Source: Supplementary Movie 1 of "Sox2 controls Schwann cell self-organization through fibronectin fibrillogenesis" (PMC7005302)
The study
The authors use RSC96, a spontaneously immortalised, non-myelinating rat Schwann cell line with almost undetectable Sox2 protein, to ask how the transcription factor Sox2 affects Schwann cell behaviour and the extracellular matrix. They compare unmodified cells with clones made to overexpress Sox2.

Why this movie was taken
It shows the unmodified (wild-type) cells, the reference for a companion movie of a Sox2-overexpressing clone. Cells were seeded at 23,000 per cm² in maintenance medium (DMEM with 10% fetal bovine serum). It is a single-panel, greyscale transmitted-light movie (10X objective) with no fluorescent marker. Coloured lines, absent from the first frame and present in the last, are tracks of single cells drawn by software, one colour per cell; the paper tracked cells over the last 42 h. The legend gives one frame every 25 min for 72 h, the methods 85 h; the file has 317 frames, which matches neither, so the time per frame is uncertain. No clock or scale bar is visible in the first and last frames.

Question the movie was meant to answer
How do individual wild-type Schwann cells move over several days, and how are they arranged relative to one another?

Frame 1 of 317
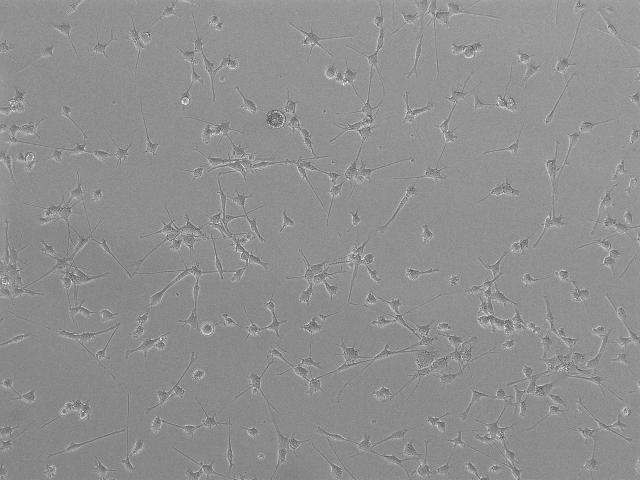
These are RSC96 Schwann cells, a rat glial line that does not myelinate and makes almost no Sox2. Without axons to follow, each cell must find its own way over the dish, where serum proteins probably provide the adhesive coating. Schwann cells in culture typically move by extending thin processes supported by microtubules and actin, gripping through integrins, and pulling the cell body along. When processes meet, cadherins can hold neighbours together or contact can turn them away, so the balance between adhesion and repulsion shapes the population. In injured nerve, Sox2 is known from other work to shift that balance toward clustering through N-cadherin, so these low-Sox2 cells give the baseline for migration and arrangement.

The culture is still sparse, with much bare substrate. Most cells have already attached and polarised: many are spindle-shaped or carry several processes, some several cell-body lengths long. Others remain compact, and a few are round and highly refractile, which could mean weak attachment, mitosis or death. Cells already touch in short chains and small star-like groups, but their axes point in many directions, with no shared alignment across the field. Whether these contacts formed by migration, division or clumped seeding cannot be told from one frame, and no tracks have yet been drawn.

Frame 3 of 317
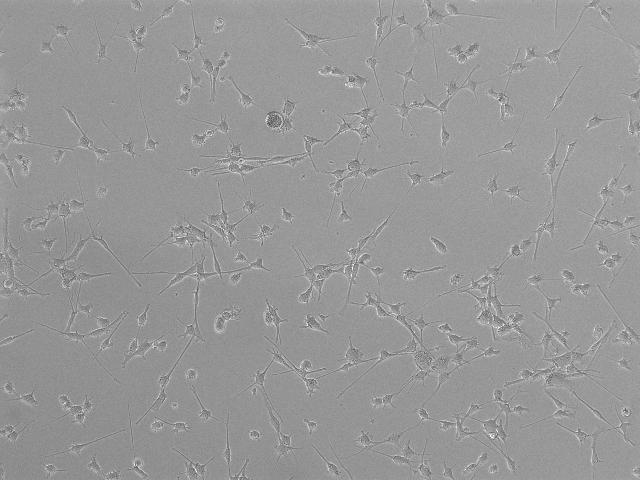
The Schwann cells are exploring rather than settling: over two frame intervals many shift by about a body length and rebuild their processes, while the culture as a whole stays sparse and unaligned. Retracting one protrusion and extending another would let a cell reorient without axons to guide it. One isolated cell in the right half extends a pointed process, then draws it in and becomes a smooth oval, showing how short-lived polarity can be.

Contacts are equally changeable. A touching pair has come apart, whereas the dense group nearby has rearranged from a curved chain into a clump, and cells in the upper-centre group now lie more nearly parallel. This suggests that adhesions are made and released readily.

Two of the round, refractile cells have become elongated, lobed shapes, so they were alive; division is plausible, but respreading or contact with a neighbour could look the same. The large granular sphere barely moves.

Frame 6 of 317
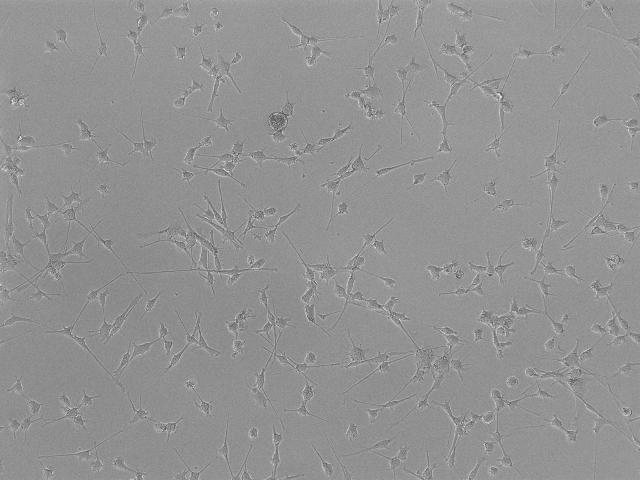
The Schwann cells are rewiring their contacts, breaking some chains while building others. In the lower left, a vertical string loses its hold on the long horizontal process, and its cells shorten and regroup as a small fan of spindles. Nearby, a cell leaves a cluster and moves into the gap, linking that same horizontal process to a cell below it. The lower cell's thin process, already extended, becomes occupied by a thicker, elongated body, and its far end comes to meet a star-shaped cell. Probably the process anchors first and actomyosin contraction then draws the body along it, although a second cell using it as a track could look similar.

Long processes can outlast the arrangements around them: the horizontal one keeps its path while its neighbours change. The parallel bundle in the upper centre has already loosened into shorter, separate cells, so that alignment was transient. Net change in density is not evident, which favours rearrangement over growth.

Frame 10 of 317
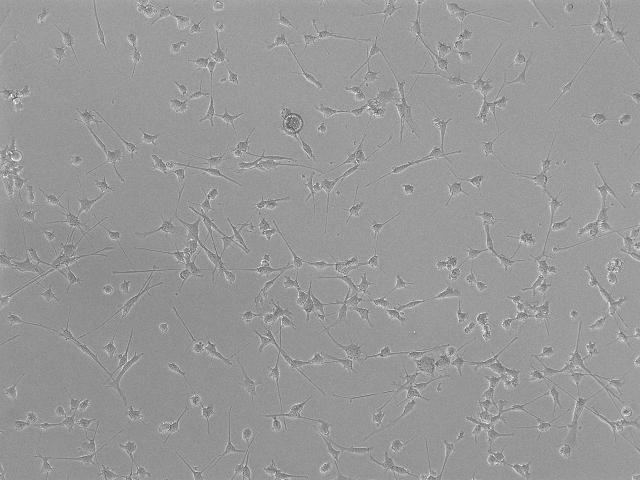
The Schwann cells are dismantling their tighter groups and handing the members on to new partners. In the lower right, a compact cluster stretches into a chain and then breaks: one end contracts into its own small clump, a few refractile cells are left between, and the lower cells join the group beneath. Neighbours pulling in opposite directions probably overcame adhesions that are too weak or short-lived to hold a clump together. The dense radiating hub beside it also loosens.

Just above, a star-shaped cell sends a process away from its neighbours, meets a compact cell and bridges to it with a thickened body, again suggesting reach, attach, then pull. Another hub cell slowly lengthens a straight process into bare substrate.

The large granular sphere, nearly stationary until now, shifts about its own width late in the interval, probably dragged by attached cells, since the long horizontal process holds its place.

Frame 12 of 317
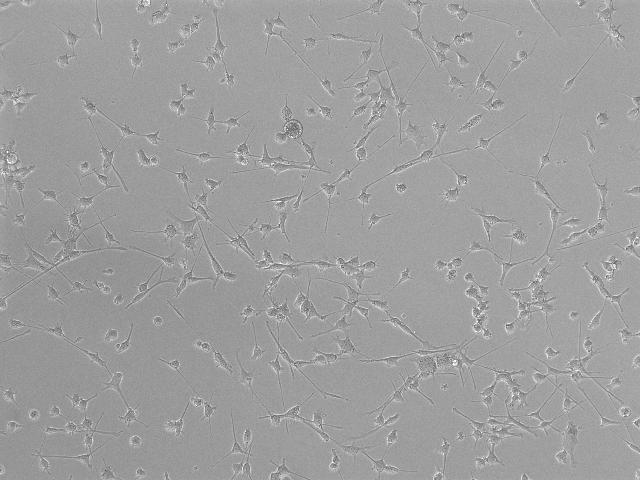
The Schwann cells keep exchanging partners, and even their long processes prove temporary. The long horizontal process that earlier held its path as its neighbours changed breaks up: first only its outer stretch remains as a straight rod, then that disappears too. Its anchorage has probably failed, followed by retraction, so my earlier point about persistence holds only briefly.

Elsewhere in the left half, two cells tied to the same partner diverge. One keeps its link and gains a neighbour on its other side, making a chain of three. The other's connection thins and appears to part as its body stretches the opposite way, as expected if it pulls itself free. Below, two processes extend toward each other until their tips nearly meet.

The dense upper-centre cluster opens into looser strings, and a clump right of centre becomes a column of rounded cells. Cohesion remains local and reversible, without shared alignment.

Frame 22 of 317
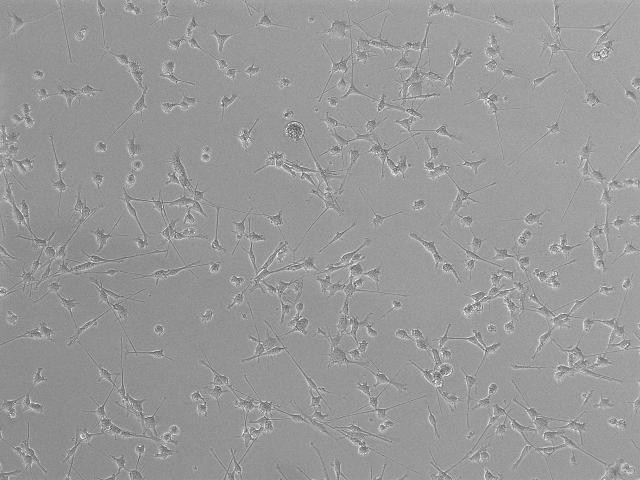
The Schwann cells keep swapping partners, and one cell near the right side now shows clearly how a body moves between anchored processes. At first it belongs to a chain. The link to the cell below breaks early, and the body then advances steadily along its leading process, whose tip creeps forward and then holds, so the process shortens. Behind it a thin trailing process lengthens while its tip stays almost fixed. This strengthens the reach, attach, then pull idea for this cell: the ends grip the substrate, and actomyosin probably draws the nucleus and body forward, faster than the rear lets go.

A neighbour to its left has lost its long link to a bundle, and its own trailing process ends at nearly the same spot. The two may still be tied at their tips while their bodies separate.

The freed lower chain contracts into compact cells, while nearby cells assemble a longer column. The long oblique bundle right of centre also breaks up. Overall disorder is unchanged, but cell number begins to creep up, by roughly a tenth, so division is probably already adding cells, although entry from outside could contribute.

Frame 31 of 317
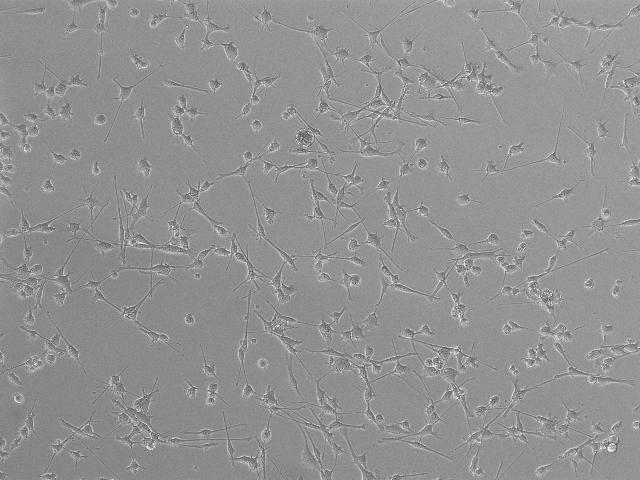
The Schwann cells now show that both their polarity and their clumps are reversible. What appears to be the same right-hand cell that was hauling its body toward an upper anchored tip has turned back. That tip stays nearly fixed while the body slides away from it, step by step, toward the opposite process, so the former leading process lengthens into a tail. Probably contractile pull shifted from one anchored end to the other, letting the cell change course without first rounding up.

Clumps form and open at different sites. In the lower right, rounded cells draw together into a dense radiating hub around mid-interval, which then loosens into separate cells and processes. Just above, a loose string progressively compacts into a tight clump, even as a long straight process beside it creeps outward, so contraction of the group and exploration from its edge coexist.

The large granular sphere drifts slowly, with elongated cells now against it. Local chains lengthen, but the culture stays sparse and shares no alignment.

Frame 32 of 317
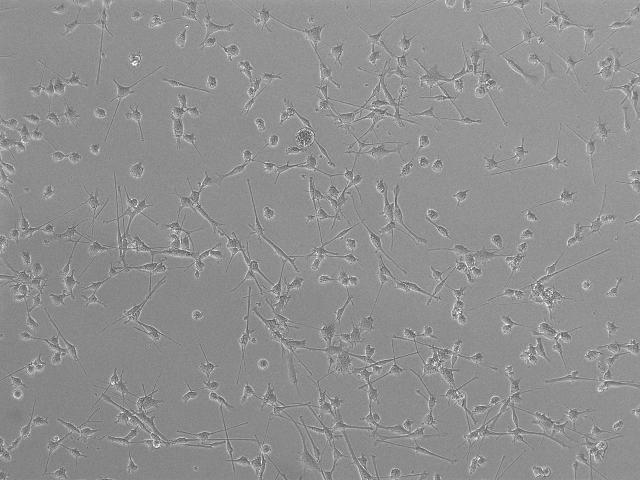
The Schwann cells lose several of their longest bridges within this single interval, suggesting that the links were under tension and failed quickly. In the lower right, a star-shaped cell and an elongated cell were joined by a thin oblique process. That link is now gone: the elongated cell has straightened into a spindle with a free tip, and the star-shaped side keeps only a short, differently angled process. In the lower left, another chain parts and its freed cell turns along a new axis. Probably contractile pull outlasted adhesion at the junction, although active release followed by retraction would look the same.

New contacts form alongside these losses. Near the right edge, a spindle leaves its chain and shortens into a compact cell, while its former partners shift toward a star-shaped neighbour and link to it. The long straight process beside the tight clump still holds its tip.

In the upper left, a granular oval cell becomes strongly refractile, so it has rounded up; mitosis, detachment or death are all possible.

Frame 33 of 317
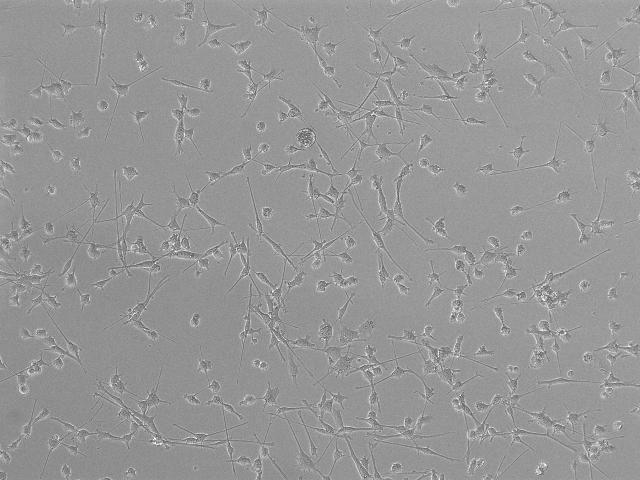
One Schwann cell divides while its neighbours keep rearranging. An isolated round, haloed cell below the centre becomes two equal, smaller bodies side by side, with no neighbour close enough to have joined it, as expected of cytokinesis after mitotic rounding. A second small refractile pair appears at the upper end of a chain in the lower right, and the cell that had rounded up in the upper left is now elongated and lobed, less refractile. Division would fit these two as well, but blebbing, respreading or contact could mimic it. So the culture is proliferating, though one interval is too short to show a rise in density.

Contacts keep turning over around these cells. Right of centre, a long spindle contracts into compact, rounded bodies and loses its link to the cell above. The dense lower-right clump opens out, and a cell tethered to it detaches while a straight process beside it keeps its tip in place. Just to the left, a star-shaped cell's arm meets the process of an elongated neighbour, forming a curved bridge. Local loosening and new attachment thus continue together.

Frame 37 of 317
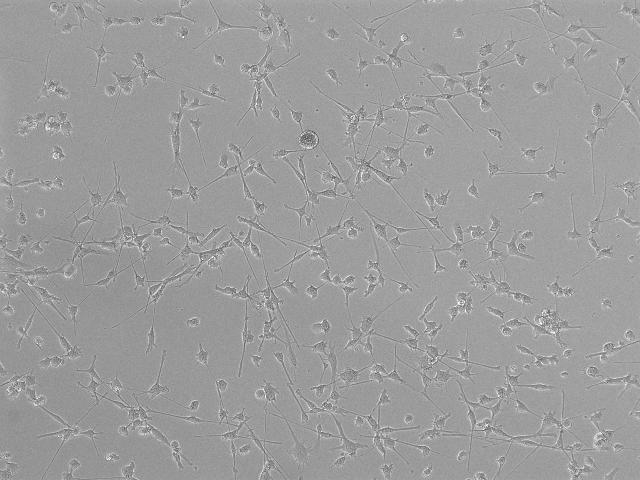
The Schwann cells are breaking small groups apart and passing their members to larger ones. In the lower left, one cell of an isolated cluster pulls away from the rest, leaving only a fine thread behind it, and becomes a free-standing spindle. Its former partners lengthen the opposite way and join the band of cells above, so the split looks like a tug-of-war in which the junction yields first. Nearby, a star-shaped cell extends a process, then mostly holds its tip while the body creeps after it, again fitting reach, attach, then pull.

Loss of spreading accompanies clumping. A lower-left chain loses its long process and packs into a refractile clump, and scattered compact cells at the upper left gather into tight knots. Not every link fails: a horizontal bridge between two cells right of centre survives.

Another cell rounds up within one frame and stays round for several, then touches a bundle. Mitosis is possible, but no daughters appear.

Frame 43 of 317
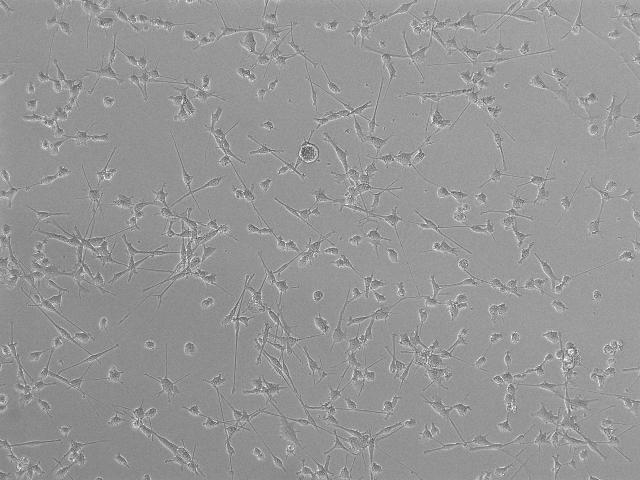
The Schwann cells form wider, branched networks where neighbours are close, while several isolated cells stall. In the lower left, the band of chained cells reorganises into star-like hubs with crossing processes. By the end a star-shaped cell spans the gap between two hubs with a straight process. Nearby, another cell's long downward process is gone one frame after it appears fully extended, so probing can be brief.

Just below, an isolated spindle draws in its tail and rounds up, and a second elongated cell also becomes compact. Another lone cell keeps one long process but sprouts short ones around its body and hardly moves, probably because opposing pulls balance when no single front dominates. Contact may help sustain elongation, though isolated spindles elsewhere show it is not essential.

An oblique lower-left string keeps its axis as its cells rearrange, so some tracks outlast individual positions. The granular sphere shifts again with cells attached, consistent with being dragged. Shared alignment across the field is still absent.

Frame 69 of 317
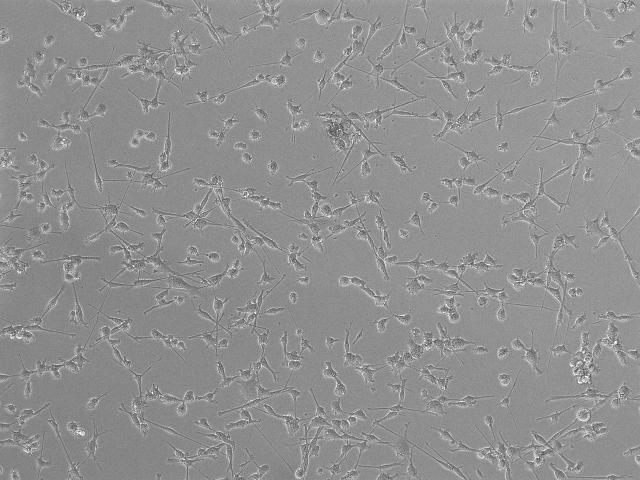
The Schwann cells redistribute into formerly bare substrate by breaking up dense networks and building new chains. The gap in the lower left, which held only scattered compact cells, becomes crossed by short strings and branched groups. Above it, the hubs first draw out into a long, nearly parallel bundle, which then shortens and reopens with a broad, flat cell among its remnants. Migration can explain this filling, but the population also grows: cell number rises a little across the interval and is now about a third above the start of the movie, so division probably contributes.

Not every clump reopens. In the lower right, a knot of round, refractile cells stays almost in place through most of the interval, probably because its members grip the dish poorly; mitosis or death could contribute.

The large granular sphere loses its bright rim early and stays dark, while elongated cells gather against it and lie over it until its outline looks ragged. The dark body itself stays compact, so the change is probably one of attachment and focus, not the sphere coming apart. It also shifts by about its own width or more, as expected if the attached cells drag it.

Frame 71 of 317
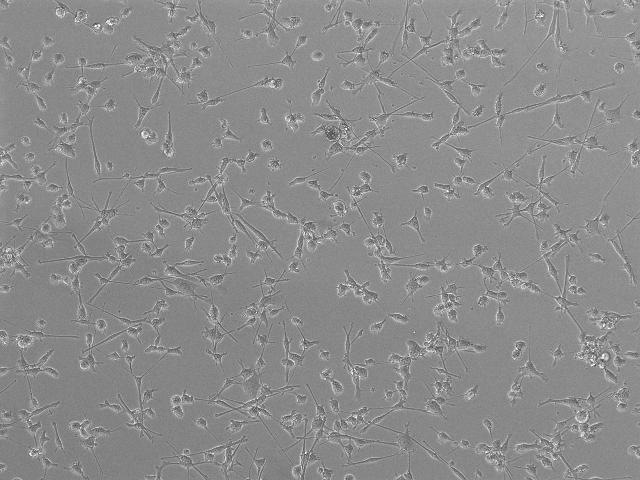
The Schwann cells are stretching compact groups into strands, apparently between ends that still grip the dish. In the left half, a small hub tethered on one side and carrying a long process on the other opens into a straight string. Its outer ends barely shift as the bodies spread between them, so the cells probably pull on one another along existing anchorages. Below it, a star-like hub thickens its oblique arm, and a horizontal spindle gains neighbours at its end and along its side. Toward the upper right, nearly collinear links fill with elongated bodies and form a longer cord, a local alignment only.

The refractile knot in the lower right is still tight at first, then spreads as a straight process from a neighbouring hub reaches it. Traction could be loosening it, though its cells may simply be respreading.

The granular sphere stays compact and dark among the cells pressed against it.

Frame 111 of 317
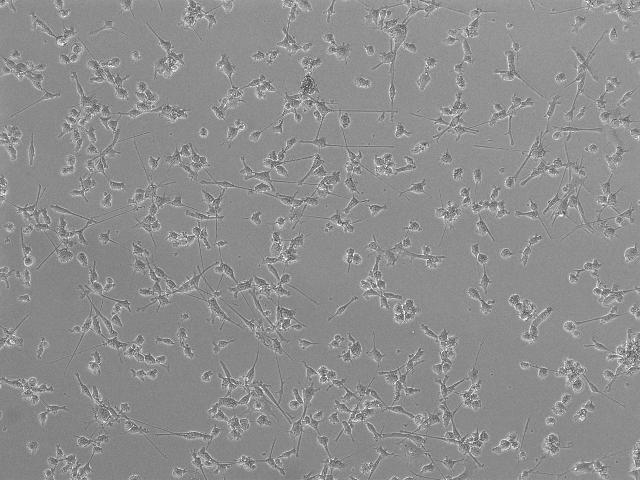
The Schwann cells keep remodelling their network without settling into one pattern, although a few sites outlast the cells' constant partner changes. The long cord toward the upper right first shortens and breaks into pieces, then is lost among compact groups. In the upper centre, a vertical strand keeps its axis late in the interval as bodies change along it, so a tethered strand can probably serve as a track. In the left half, what appears to be the broad, flat cell stays near one place while spindles gather and separate around it, perhaps because it grips a larger area.

The lower-right knot opens partly into strands, then packs together again at almost the same site, so cohesion can recover after stretching.

The granular sphere hardly moves at first, then travels about three of its own widths upward within a few frames while staying compact, which favours towing by attached cells. Cell coverage stays roughly level over this interval after the earlier rise, and shared alignment across the field is still not evident.

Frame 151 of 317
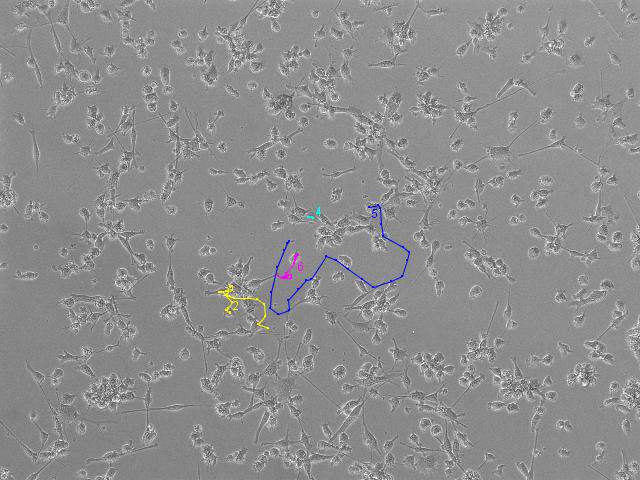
The Schwann cells move in very different ways at the same time, and the software tracks now show this for single cells. Cell 5 travels farthest, in fairly straight runs broken by sharp turns; it doubles back, so its net displacement is only about a quarter of its path. Cell 2 first crosses open substrate, then shuttles back and forth beside a group of compact cells. Cell 6 dithers in place, then makes a short run, while cell 4, tracked only late, barely moves. Neighbour contact may explain cell 2's stall, but a few tracks cannot separate contact from intrinsic differences in motility.

In the lower left, the crossing network of long processes shortens and fragments. A slender curved strand replaces part of it, then thickens as bodies occupy it, supporting the idea that strands serve as tracks. Below, a radiating group compacts into a dense refractile clump, probably because cell-cell pull exceeds grip on the dish.

The granular sphere only wanders locally. Shared alignment is still absent.

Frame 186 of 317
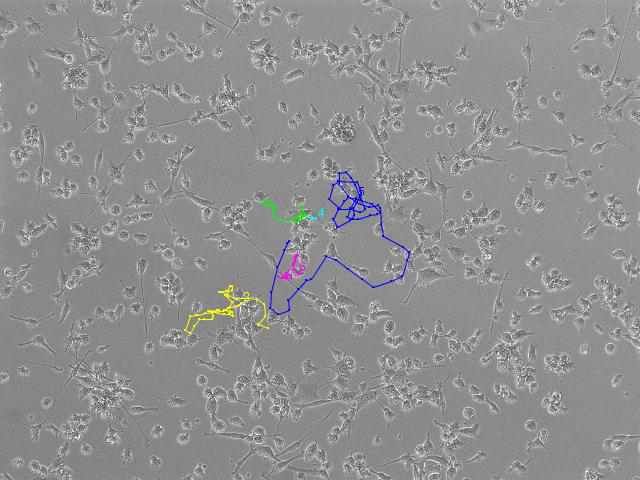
The Schwann cells keep moving, but individual cells now turn much of that motion into local search. Cell 5 no longer makes long runs and instead loops repeatedly through a small area, its steps still often long, so it has lost directional persistence more than motility. Cell 2 travels outward by mid-interval, then almost retraces its route. Deposited matrix or a neighbour's process may guide the return, although contraction towards an anchored end could do the same. A newly tracked cell first dithers, then makes one quick run into a cell group and jitters there, consistent with contact restraining it after arrival.

Cell 4 stays within about a body length, its track gaining only a tiny step or two, with a compact cell lying at the track's end in many of these frames. It therefore looks sedentary, even though other cells stream past it.

A bundle of spindles forms beside that site and soon disperses. The granular sphere, still intact, shows its smooth rim again at times and keeps wandering with cells attached. Cell arrangement remains patchy, without common alignment.

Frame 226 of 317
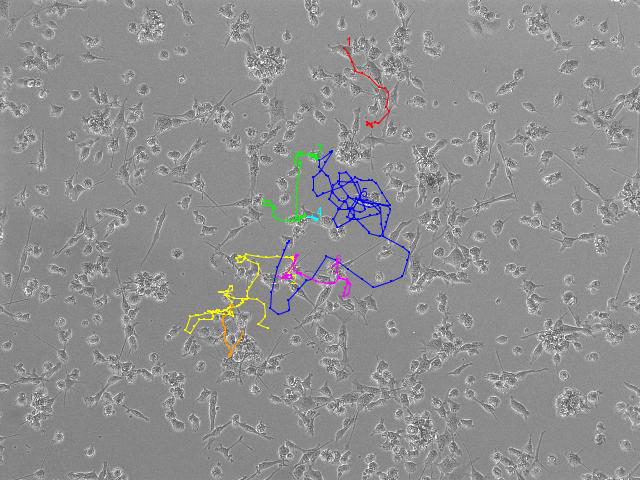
The Schwann cells alternate between waiting and running, so contact holds them only for a time. Cell 3, which had jittered inside a group, makes a nearly straight run upward of about four cell bodies in five or six frames, then resumes small steps near other cells. An elongated body sits at the track's tip through the run, so the movement is real; another cell had been waiting just above the group, however, so the track may have passed to it as the run began. If it is one cell, contact restrained it only reversibly. Cell 2 repeats the pattern, moving onto new ground, circling briefly, then crossing to another group; cell 6 leaves its site, pauses and turns. Two cells are newly tracked: cell 1 near the top dithers before setting off, and cell 7, lower left, first moves down and then turns back up. Each pause probably ends when one protrusion wins and the rear releases. Cell 5 instead keeps looping, with excursions out of its small area and back.

Cohesion also strengthens locally. In the upper left of centre, a loose column contracts late into a dense, rounded clump, probably because cell-cell pull exceeds grip on the dish. The granular sphere, after local wandering, shifts quickly rightward into another cell group, consistent with towing. Dispersed cells persist between clumps, without shared alignment.

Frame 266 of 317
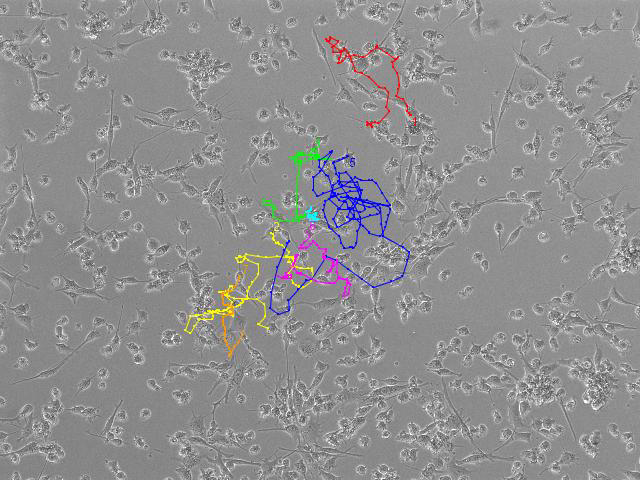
The Schwann cells combine long looping excursions with tight local jitter, and the culture as a whole begins to slow. Away from the tracks, the typical shift of cells between frames falls by roughly a third to a half over this interval. Crowding, lasting contacts or ageing medium could each cause this, and the movie cannot separate them.

Cell 1 dithers near the top of its run, then breaks away around mid-interval and arcs back down to about the level where its track began, a few cell lengths to the right, beside the granular sphere. Cells 2 and 6 leave their pausing sites; cell 6 climbs to cell 4's side, while cell 2 swings back and heads up toward the place where cell 3's track began. Cell 4 remains sedentary, and it and cell 3 mostly take tiny steps. Cell 5 makes an outward excursion, then returns to looping and heads upward. Persistent runs probably require one protrusion to dominate; competing protrusions or neighbours could keep the others local.

The dense clump left of the upper centre shifts several cell widths as a group and becomes irregular, probably pulled unevenly by its attached cells. Lower down, spindles form stretched, partly parallel strands while dense clumps persist to the right. Alignment thus remains local.

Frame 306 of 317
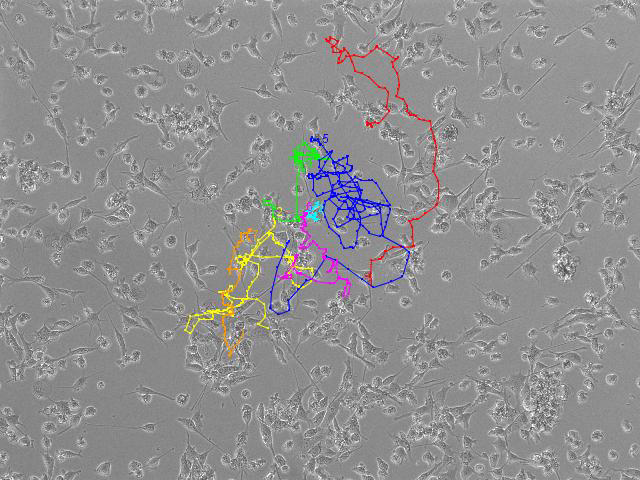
The Schwann cells now show that whole clumps can move and merge, so clustering does not need high Sox2. In the lower right, two dense clumps approach, touch and fuse into one large rounded mass by mid-interval, which then loosens at its edges and is drawn out into a column. Cells bridging the two probably pulled them together, and traction at the edges may then have stretched the merged group. Above it, another clump drifts several cell widths left, leaves strands behind and re-forms as a compact ball.

Single cells meanwhile move less: between frames most shift only about half as far as before the slowing began, while packing is tighter. Cell 1 is the exception. It leaves its stop and makes its longest sustained run, downward and then left across cell 5's old route, slowing at the end, so the slowing does not affect every cell alike. Cell 2 retreats, dithers and comes back up, again a shuttle. Cell 7 advances in short steps, whereas cells 3, 4 and 6 jitter. Cell 5 loops, then makes small steps beside cell 3; contact may be slowing it. Spindles and scattered cells still point in many directions.

